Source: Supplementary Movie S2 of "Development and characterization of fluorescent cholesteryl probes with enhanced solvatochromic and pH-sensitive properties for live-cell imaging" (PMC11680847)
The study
The authors build a modular set of cholesterol analogs (CND1 to CND10), each with cholesterol joined by a linker to a naphthalimide dye carrying a variable head group. They test the probes in solvents, model membranes, simulations and living cells.

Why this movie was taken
It is part of the live-cell imaging of the probes. It shows cultured mouse NIH 3T3 fibroblasts 24 h after incubation with CND2 (glycine linker, piperazine head group). Green is CND2; red is LysoView, a commercial lysosome marker. By the general methods, cells got 1 µM probe for 1 h, then dye-free medium, and LysoView (0.5 µM, 1 h) just before confocal imaging at 37 °C with a 60× objective. Single panel, two colours overlaid. The methods give 10 s per frame for 3–5 min for time-lapses; the file's 41 frames do not fit this exactly and no clock is printed, so timing is unsure. A scale bar is drawn but its length is not stated.

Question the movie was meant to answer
Where are the CND2 and LysoView signals in the cell a day after loading, how do they relate to each other, and what does each do over the recording?

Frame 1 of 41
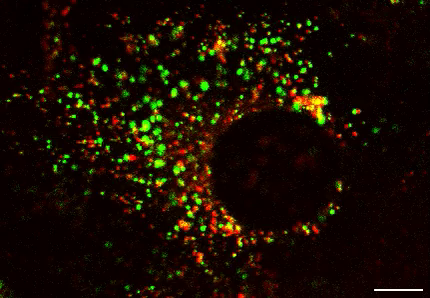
This fibroblast is handling a cholesterol analog it took up a day ago, and most of the probe now sits in discrete compartments rather than along a visible cell outline. Cells normally receive cholesterol through endocytosis; lysosomes release it to other membranes, and surplus can be esterified and stored in lipid droplets. Lysosomes stay acidic by pumping protons, and motors carry them along microtubules. The experiment asks whether CND2 follows the lysosomal route or ends up elsewhere. Its piperazine, if basic enough, could also favour trapping in acidic lumens, independently of cholesterol sorting.

Both labels fill the cytoplasm around a large nucleus that excludes CND2 and nearly all LysoView. CND2 marks many round bodies, the largest to one side of the nucleus, and many carry little LysoView. LysoView marks smaller, often irregular puncta, plus a faint haze beside the nucleus. The two signals overlap mainly in clusters against the nuclear edge, and elsewhere many puncta touch side by side. So the populations are intermingled but only partly shared. The round CND2-rich bodies may be lipid droplets, or endolysosomes that retain LysoView poorly; no droplet marker is present to decide. Organelles moving between channel scans could also split one compartment into a false pair.

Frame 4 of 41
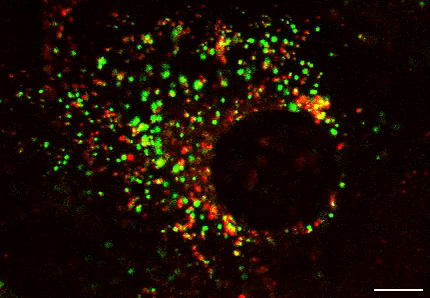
The cell keeps its two labelled populations in place overall while individual organelles shift and change neighbours. The largest CND2-rich bodies beside the nucleus mostly jostle locally, as expected for bulky organelles that are crowded or tethered. Smaller puncta of both kinds rearrange to a similar degree, so at this stage neither population looks clearly more mobile. Below this group several LysoView puncta now form a curved chain in the cytoplasm, well short of the nuclear edge, perhaps along a shared microtubule, though no cytoskeletal marker is present.

One bright LysoView body and its CND2-rich neighbour stay side by side throughout. This weakens the idea that scan delay explains that pair and suggests two touching organelles, or separate domains of one. Other associations are brief: at the far side of the nucleus, a CND2 spot disappears from beside its LysoView partner, having moved away or left focus. A CND2 body also appears to leave the mixed perinuclear cluster and shift along the nuclear edge, while the cluster persists. Neither marker clearly gains or loses signal overall, so this interval shows movement without evident probe transfer.

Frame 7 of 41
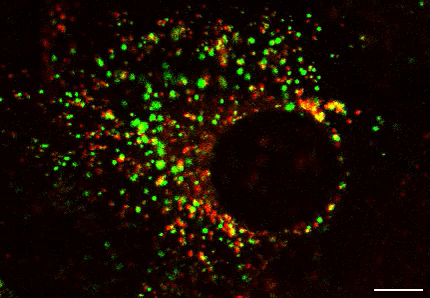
The cell is splitting its mixed perinuclear cluster. A lobe first reaches outward from it, a small group carrying both markers then separates, and by now most of the overlapping outer part has joined that group as a short arc beyond the nuclear edge. CND2 and LysoView move out together, which suggests that these organelles contain both or are physically linked. Motor-driven transport is likely, though drift within a crowded cluster could contribute. The large CND2-rich body at the cluster's other end stays put, so the two neighbours are not rigidly coupled.

Farther along the nuclear edge, a LysoView punctum comes to lie against a CND2 body, which is now flanked by LysoView on both sides. Such contact could precede exchange or fusion, but the overlap alone shows neither. A large CND2 body nearer the cell's upper side keeps its LysoView neighbour, so some contacts last. The curved LysoView chain has broken up, so it was a passing alignment.

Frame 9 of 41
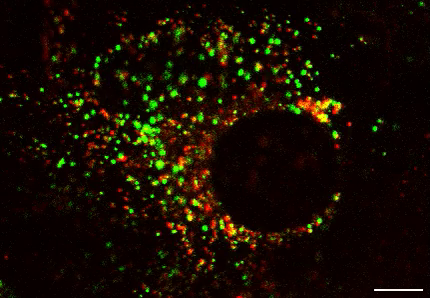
The cell brings its mixed perinuclear organelles back together: the arc that had separated first reconnects with the parent cluster, then settles against it as one compact group. The split reported earlier was therefore temporary. CND2 and LysoView return together, again suggesting compartments that carry both or are physically linked. Back-and-forth motor transport or elastic tethering could explain the reversal, but with no visible microtubules or contact sites, the two cannot be told apart.

Elsewhere the contacts differ in stability. Out in the cytoplasm, one CND2 body and its LysoView neighbour keep touching while shifting slightly, whereas another mixed spot gives way to an elongated LysoView structure, with CND2 appearing separately nearby. These were probably two adjoining organelles that parted, though loss of focus could contribute. The CND2-rich bodies to the side of the nucleus crowd closer yet remain largely distinct, with no clear fusion. Neither label shows a sustained overall change.

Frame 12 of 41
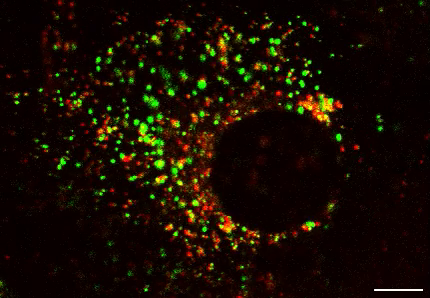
The cell keeps gathering CND2 and LysoView organelles into small mixed groups while leaving most bodies separate. Beside the nucleus, under the largest CND2-rich body, CND2 and LysoView puncta first line up as a short chain and then draw into a compact mixed spot. At the opposite nuclear edge, a CND2 body creeps steadily along the rim, meets a second CND2 body and ends up packed with it between LysoView organelles. Its gradual, one-way path suggests slow transport along the nuclear surface, though being carried by moving neighbours could look the same. The new overlap here comes from organelles converging, so it need not mean that probe has passed between them.

The rejoined perinuclear cluster stays together, and the bright LysoView body in the cytoplasm still touches its CND2 partner, so that contact is unusually durable. Two CND2-rich bodies also press together but keep separate lobes, so they have docked without clear fusion. The large CND2-rich bodies are not uniform: one toward the cell's upper side is almost free of LysoView, whereas the largest, beside the nucleus, carries a weak LysoView signal above its surroundings, as a poorly labelled endolysosome might.

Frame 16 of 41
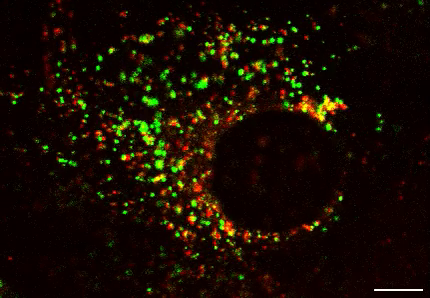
The cell again loosens its mixed cluster on the nuclear edge, and organelles that left can return. The cluster's outer lobe, carrying both markers, pulls partly away but stays connected. The CND2 body that had left it earlier lingers on the nuclear rim, then over the last step shifts back against the cluster's base. This stop-and-go reversal is typical of motor-driven organelles that pause or are held by contacts, though neither motors nor tethers are visible.

At the lower nuclear edge, the larger CND2 body packed against LysoView organelles drops out of the group, through movement or focus, leaving smaller CND2 spots still touching LysoView. That docking was probably temporary for one member only. Nearby, a CND2 spot appears to hop along the rim and then stall.

In the cytoplasm, the durable pair rearranges: CND2 now overlaps one end of the LysoView body while the other end remains LysoView-rich. Partial stacking explains this as well as fusion would. The docked CND2 pair toward the cell's upper side stays lobed, and the largest CND2 body beside the nucleus keeps its weak LysoView signal.

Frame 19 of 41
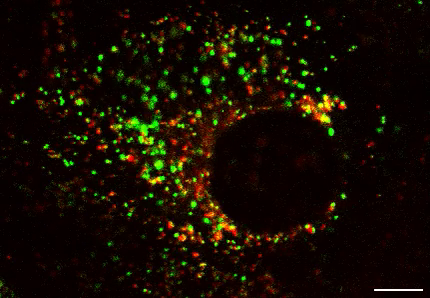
The cell brings separate CND2-rich compartments into contact beside the nucleus. Two clumps, still divided by a narrow gap at first, are then bridged and held as a lobed chain. The bodies remain distinguishable, so this is clustering, possibly with tethering, rather than demonstrated fusion. The large round body below them barely moves but loses about a third of its weak LysoView signal while staying full of CND2. Dye leak, a rise in pH, bleaching or a change of focal depth could each cause that. The mixed spot beneath it compacts, then stretches out again beside a CND2 neighbour.

The durable cytoplasmic pair resolves back into a CND2 body next to a LysoView body. Their earlier partial overlap was therefore probably stacking, and the contact outlasted it without obvious mixing.

At the nuclear edge, the mixed cluster persists, but the CND2 body that had returned to its base edges away along the rim again, so that return was brief. Another lobed CND2 group toward the cell's upper side fades and blurs, more likely leaving focus than losing probe.

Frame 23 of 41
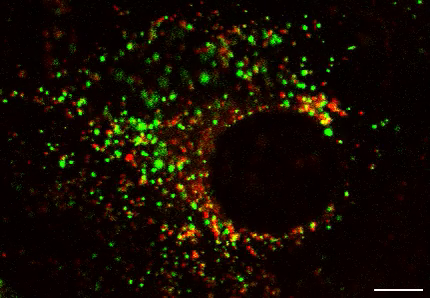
The cell separates its most durable CND2–LysoView pair. The CND2 body pulls away from the bright LysoView body early in the interval, and a small mixed spot that briefly appears on the latter is soon gone. The LysoView body then stays nearly in place, compact, round and with little CND2. Long contact therefore left no obvious probe transfer, and these were most likely separate organelles. At least some strongly labelled lysosomes thus hold little CND2 after a day. CND2 fluorescence is pH-dependent through its piperazine, and acid brightens a related piperazine probe (PMC12445076), so acidity is unlikely to be hiding CND2 there.

Beside the nucleus, the arc of mixed puncta under the large CND2-rich body breaks up while that body stays put and its weak LysoView signal falls by about half again. The bridged CND2 chain loosens into distinguishable bodies, supporting clustering over fusion. Toward the cell's upper side, the blurring CND2 group is briefly joined by another small CND2 body, then grows fainter still, as expected if it is leaving focus.

At the nuclear edge, the mixed cluster spreads outward into a LysoView-rich lobe. The CND2 body below it touches its base again, then edges away, consistent with loose tethering or back-and-forth transport.

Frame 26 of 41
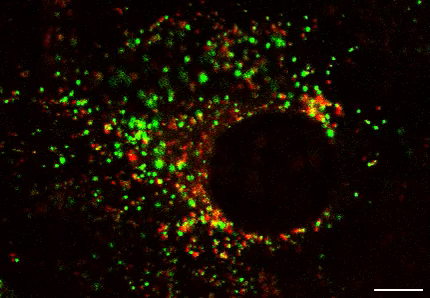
The cell draws several lysosome-rich groups together at the lower nuclear edge. An elongated LysoView column there holds for one frame, then gives way to a more compact mixed group against the nucleus, and a neighbouring cytoplasmic cluster becomes linked to it by a chain of puncta carrying either or both labels. Motor-driven gathering is likely, but the added overlap reflects crowding and need not mean that CND2 has entered those lysosomes.

The bright LysoView body, now without its long-term CND2 partner, stays CND2-poor and shifts only slightly, so its separate content outlasts the parting. Beside it, the loosened CND2 bodies pack back into a lobed clump, again reversible clustering, while the largest round body barely moves.

At the upper nuclear edge, the mixed cluster's LysoView-rich lobe becomes partly detached, whereas the CND2 body stays by its base. On the far side, a CND2 spot jumps away from the nucleus in one step, then slips partly back, a saltatory motion consistent with intermittent motor transport.

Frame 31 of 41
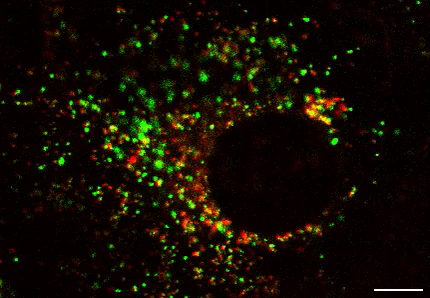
The cell lets a long-lingering CND2 body go from its mixed cluster at the upper nuclear edge while the cluster itself pulls together. The body stays at the cluster's base at first, shifts along the rim in one short step midway, then remains parked beyond a gap. Meanwhile, the partly detached LysoView-rich lobe rejoins the cluster. The two neighbours behave independently, as expected for separate organelles under brief transport or loose tethering.

Below the CND2-rich region, the chain linking lysosome groups breaks up early, and a compact mixed group re-forms later beside the nuclear cluster. That linkage was therefore temporary, and the new overlap again reflects gathering rather than demonstrated probe entry.

The bright LysoView body changes from round to elongated, perhaps through tubulation or a docked lysosome, yet stays CND2-poor. The nearby CND2 clump packs more tightly, with individual lobes harder to resolve, so fusion remains undecided. The largest round CND2 body barely moves.

The typical LysoView punctum is now about a fifth dimmer than at the start. The loss is strongest toward the cell's upper side, where CND2 dims too, and absent at the lower nuclear edge. Changing focal depth and bleaching explain this better than lysosomes losing acidity throughout the cell.

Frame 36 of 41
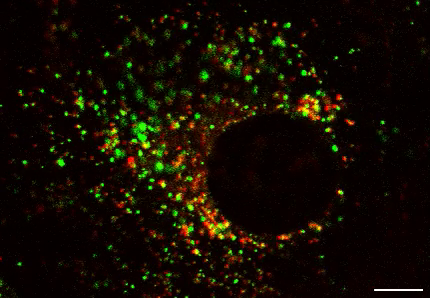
The cell loosens the mixed cluster at the upper nuclear edge again. Its LysoView-rich lobe parts at first and partly reconnects, then breaks up. Several LysoView puncta now lie outside a compact mixed core, one elongated a short way out from the nucleus, and a small mixed spot peels off the cluster's base, so lysosomes probably leave individually. The CND2 body released earlier only creeps farther along the rim. Across the nucleus, a small mixed chain slides along the edge and ends as a compact spot, again consistent with joint transport.

The bright LysoView body rounds up within one frame and stays CND2-poor, so its elongation was brief; a retracted tubule or a departing neighbour could explain it. The tightly packed CND2 clump again resolves into two distinct bodies, which argues against complete fusion, while the largest round body hardly moves.

At the lower nuclear edge, organelles crowd into a tighter group with more overlap, which convergence alone can explain. Overall brightness is nearly flat across this interval, with LysoView below its starting level, and the CND2-rich, LysoView-rich and mixed populations all persist.

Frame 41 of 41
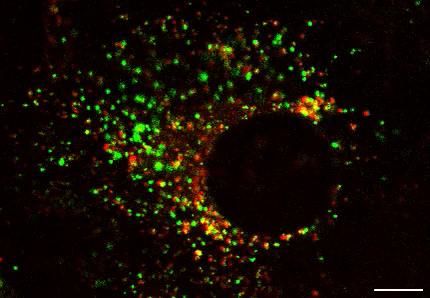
The cell lets lysosomes leave its mixed cluster at the upper nuclear edge while the core regathers. Some outlying puncta rejoin the core, but a LysoView-rich pair moves stepwise away from the nucleus, and its members then spread apart. This supports individual departure, probably by motor transport. The small mixed spot that had peeled off the cluster's base travels along the rim, touches the parked CND2 body for one frame and is gone in the next. That body ends no larger, so the spot more likely moved on or left focus than fused. The small mixed spot across the nucleus stretches and fades, perhaps leaving focus.

In the cytoplasm, the bright LysoView body elongates again and gains small mixed neighbours, yet its core stays CND2-poor. The adjacent CND2 clump becomes a curved, lobed group, and the largest round body stays put. The lower nuclear group loosens, then repacks.

Throughout the recording, contacts form and break without clear lasting exchange. A day after loading, CND2 is therefore only partly in strongly LysoView-labelled lysosomes. The CND2-rich bodies remain candidate lipid droplets or weakly labelled endolysosomes. The weak LysoView on the largest one favours the second reading for that body, and droplet and LAMP1 markers could decide.

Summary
A day after loading, this fibroblast holds CND2 mainly in round cytoplasmic bodies, intermingled with smaller LysoView-marked lysosomes. A third, mixed population gathers at the nuclear edge. Times are given as frames because the interval is uncertain (41 frames would be about 7 min at 10 s each).

The upper nuclear cluster carries both markers. It splits by frame 7, rejoins by frame 9, and loosens again around frames 16, 23 and 36. A core persists at frame 41, while a LysoView-rich pair moves away. The lower group also gathers and loosens repeatedly. Microtubule motors combined with loose tethering probably drive this, but neither is labelled.

One LysoView body touches a CND2 body from frame 1 to at least 19. They have clearly parted by frame 21 without obvious probe transfer. CND2-rich bodies beside the nucleus repeatedly pack and loosen without demonstrated fusion, and the largest barely moves. The cell thus rearranges its compartments while keeping their contents largely distinct.

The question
The movie answers partly. CND2 is mostly in round bodies with little LysoView: about half of the CND2 spots show less than half as much LysoView as CND2 on the displayed scale. LysoView marks smaller puncta and a perinuclear haze. The two signals are associated beyond chance (pixel correlation about 0.6, falling to about 0.2 when one channel is shifted), and this hardly changes over the recording. In nuclear-edge clusters, 60–70% of the CND2 area overlaps LysoView, against about a quarter in the wider cytoplasm. CND2 is therefore only partly lysosomal.

Both populations move, with contacts forming and breaking (frames 7–9, 19–23, 31–41), and no net transfer is evident. Both labels dim: the typical LysoView punctum loses about a quarter of its brightness and the typical CND2 spot about a tenth. The loss is strongest toward the cell's upper side and absent at the lower nuclear edge, so focus and bleaching probably explain most of it. Bright spots saturate, so slow exchange could be missed, and overlap may reflect crowding below the resolution limit. CND2 fluorescence is also pH-dependent through its piperazine, and a related piperazine probe brightens on protonation in lysosomes (PMC12445076), so brightness is not simply amount. One cell and no droplet marker leave the identity of the CND2-rich bodies open.

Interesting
1. The largest CND2-rich body beside the nucleus hardly moves while its neighbours rearrange (frames 1–41). It carries weak LysoView, which falls by more than half between about frames 15 and 23 and then stays low, while CND2 remains strong. It could be a bulky endolysosome that leaks dye or becomes less acidic, or a droplet lying against faint lysosomal signal. Bleaching or focus could also dim it. The immobility is clear, the fall moderately so, the identity not. A far-red droplet dye or tagged perilipin-2, alongside LAMP1 and a ratiometric pH probe, would test this.

2. A CND2 body and a LysoView body stay in contact, then part with their contents still distinct (frames 1–21). This could be an organelle contact that does not exchange probe quickly. Because acid should brighten the dye, the LysoView body probably does hold little CND2. The parting is fairly sure; the lack of transfer is only moderately so. Faster volumetric imaging with intensity tracking, plus photobleaching one partner, would test it.

3. CND2 at the nuclear edge overlaps LysoView far more than CND2 elsewhere. Perinuclear lysosomes might retain more cholesterol analog, or favour piperazine trapping or brightening, but crowding could also explain it. In the lower group, LysoView is no richer in CND2 than in the cytoplasm, which favours crowding there. Confidence is low. Super-resolution with LAMP1, dispersing lysosomes with nocodazole, and neutralising them with bafilomycin (using LAMP1 because LysoView may be lost) would help separate these.

